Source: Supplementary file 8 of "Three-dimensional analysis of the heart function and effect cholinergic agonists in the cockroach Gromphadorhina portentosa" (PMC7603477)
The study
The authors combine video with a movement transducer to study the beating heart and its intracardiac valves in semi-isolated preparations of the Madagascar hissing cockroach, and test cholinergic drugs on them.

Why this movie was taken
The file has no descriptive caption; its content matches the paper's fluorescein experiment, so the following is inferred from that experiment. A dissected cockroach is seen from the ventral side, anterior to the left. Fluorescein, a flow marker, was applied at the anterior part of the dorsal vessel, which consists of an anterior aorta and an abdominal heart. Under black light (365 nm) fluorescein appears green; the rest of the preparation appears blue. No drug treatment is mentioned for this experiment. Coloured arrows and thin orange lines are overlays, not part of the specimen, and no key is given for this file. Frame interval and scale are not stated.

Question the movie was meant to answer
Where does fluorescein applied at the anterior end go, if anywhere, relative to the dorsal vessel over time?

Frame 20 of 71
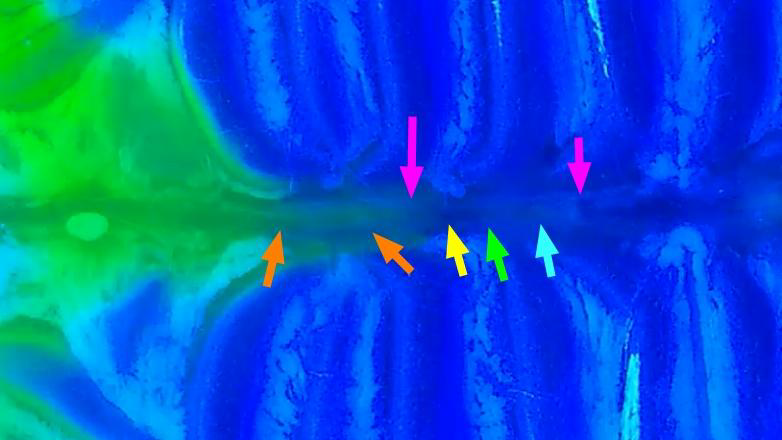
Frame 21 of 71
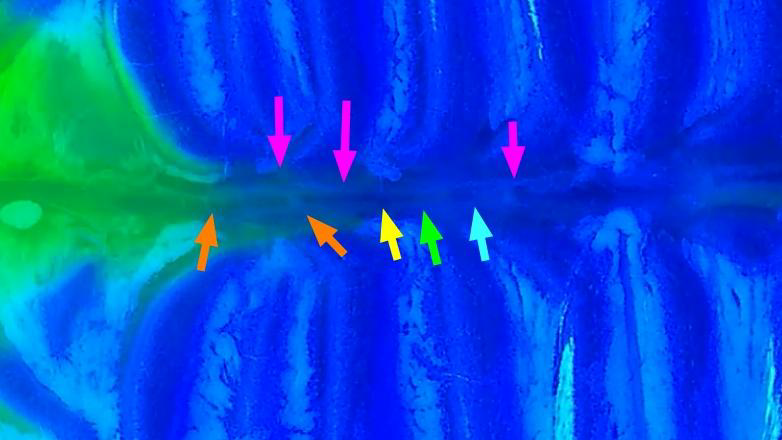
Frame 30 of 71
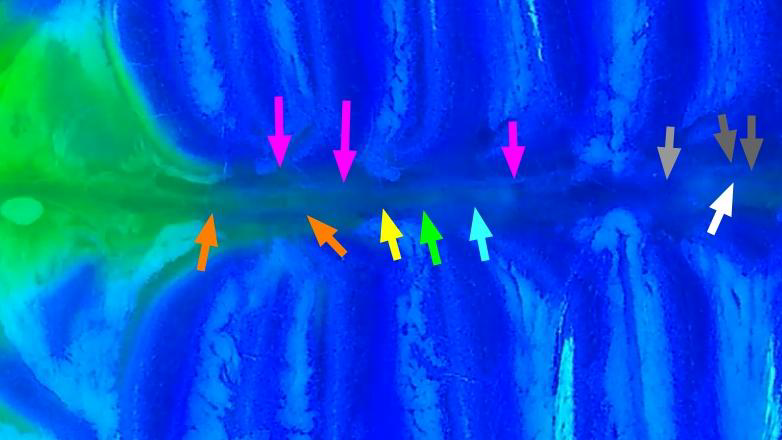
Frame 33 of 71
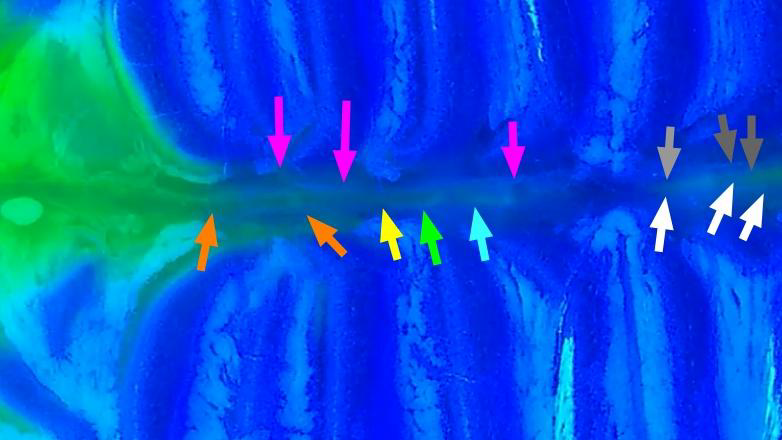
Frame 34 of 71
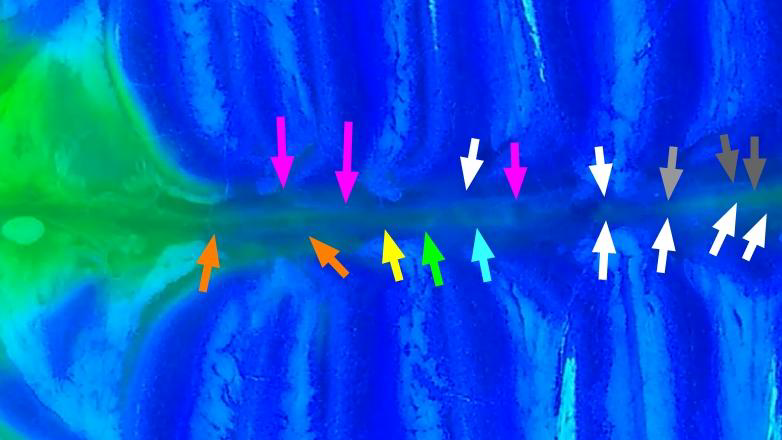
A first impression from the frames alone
Dye appears at the rear while the midline between stays undyed, then moves headward into the gap. Seen: rear haze from about frame 18, a posterior streak by frame 25, and a headward advance past the light grey arrow at frames 33 to 36, with a dark stretch still separating it from the anterior dye. Inference: fast parcels may have crossed the middle unseen and been pumped forward again, or dye outside the vessel may have entered through posterior ostia. The two routes have opposite meanings for valve competence: luminal reflux in one, normal forward pumping of recirculated dye in the other.

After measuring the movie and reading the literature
Dye reappears at the heart's rear, moves headward
In one recording of a dissected cockroach heart, dye put at the front appears at the rear of the picture while the stretch between is still almost dark, and then spreads headward; how it got there cannot be told from the movie.

The route by which the dye reached the rear cannot be settled from this file: the tail is off screen, no time base is given, and consecutive frames are nearly uncorrelated in brightness, so heartbeats are sampled sparsely. What follows rests on one preparation.

An insect heart takes in blood through side slits (ostia) and pushes it headward past internal valves. The authors put fluorescein at the cut front end to ask whether it runs backward. Their text says it filled the aorta and never entered the heart.

In Supplementary file 8 the dye enters from the front and stalls near x 570 from frame 15. The midline at the right edge then brightens, +5.6 sd in frame 18 and +18 sd in frame 20, before the camera moves and with flat tissue to either side. In 0 of the 10 frames 15-24 does any part of the stretch between rise more than 6.7 grey levels. From frame 33 to 35 the rear edge shifts headward from x 713 to 651, with a separate parcel at x 660 and a darker stretch ahead of it. Later the columns merge. The observation therefore stands, with two limits: the gap is nearly, not wholly, undyed, and front and rear pulse together, so part of the advance is heartbeat phase.

I lean slightly towards recirculation: dye outside the vessel taken in at posterior ostia and pumped forward. In Online Resource 6 a luminal pass lights each station in turn, and thinning that pass to every 12th frame still left the station at x 365-405 visible. The first rear haze also lies below the later streak. Against this, no outside stream or side entry is visible, flank tissue near the rear stays undyed, and in Online Resource 6 the middle clears behind a passing column, so brief unseen reflux remains a serious rival at about 36%. The first reader named the right two routes; neither is demonstrated.

The event did not repeat in the one movie able to show it, Online Resource 6 (0 of 1). The authors marked it with arrows, but the passages read do not describe it, and Figs 1, 2 and S1a do not show it.

Nearest known is the Drosophila work in which body-cavity tracer is sucked into the heart and pumped forward, and which also reports retrograde flow in dissected larvae (PMC11925464). Either route is therefore known in kind. What is left is one undescribed instance, and a caution: the statement that dye never entered the heart is hard to square with this file, yet dye in the heart need not mean that a valve leaked. A cannulated front end, a view of the tail and a stated frame rate would decide.

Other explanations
(1) Luminal reflux in parcels that crossed between saved frames, about 36%. For: a bright parcel reaches x about 570 in frame 15 and the rear rises three frames later; sparse sampling; clearing of the middle after a pass in Online Resource 6 (300-345: 122 at frame 13, 17 at frame 25); no visible outside route. Against: 0 of 10 frames catch a parcel in the gap while rear dye accumulates over several of them, so crossings would have to be brief.
(2) Dye creeping beside or dorsal to the heart in the pericardial sinus, hidden from this view and lighting the rear without ostial entry, about 10%. For: broad, offset first haze. Against: from frame 25 a narrow streak pulses in step with the front column.
(3) Camera move, exposure or pasting artefact, about 2%. Against: starts before the jump; flank controls flat.

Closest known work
Nearest: PMC11925464 (Drosophila valve cells, opened): tracer injected at the posterior body is sucked into the heart and pumped forward in packages; it also notes retrograde flow in dissected larvae without valve closure. Same: uptake from the body cavity and forward pumping. Differs: species, and dye placed at the rear on purpose. Left as new: one marked but undescribed instance in a hissing cockroach after front application, route unknown.
PMC7603477 (source, opened): same experiment, reports blockage only.
PMC2672055 (grasshopper, opened): apparent ostial entry of bubbles, intermittent backflow, no sustained retrograde transport.
PMC6121077 (mosquito, opened): abdominal ostia take in hemolymph in anterograde beating; true reversals occur.
PMC2944847 (mosquito extracardiac retrograde propulsion, abstract only).

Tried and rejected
A first kymograph of Online Resource 6 used a centreline about 20 px off the vessel and made its middle look dark; redone on the measured ridge it shows a continuous pass. Exposure and camera jump were rejected with flank controls. Lag correlation gave no flow direction. Speed was not computed. An earlier draft leaned more on the absence of a luminal sequence; the autocorrelation test went against that and the odds were lowered. Readings of up to +6 at x 600 in frames 14-15 were put down to scatter from the adjacent parcel (inference); slight leakage past x 570 is not excluded.

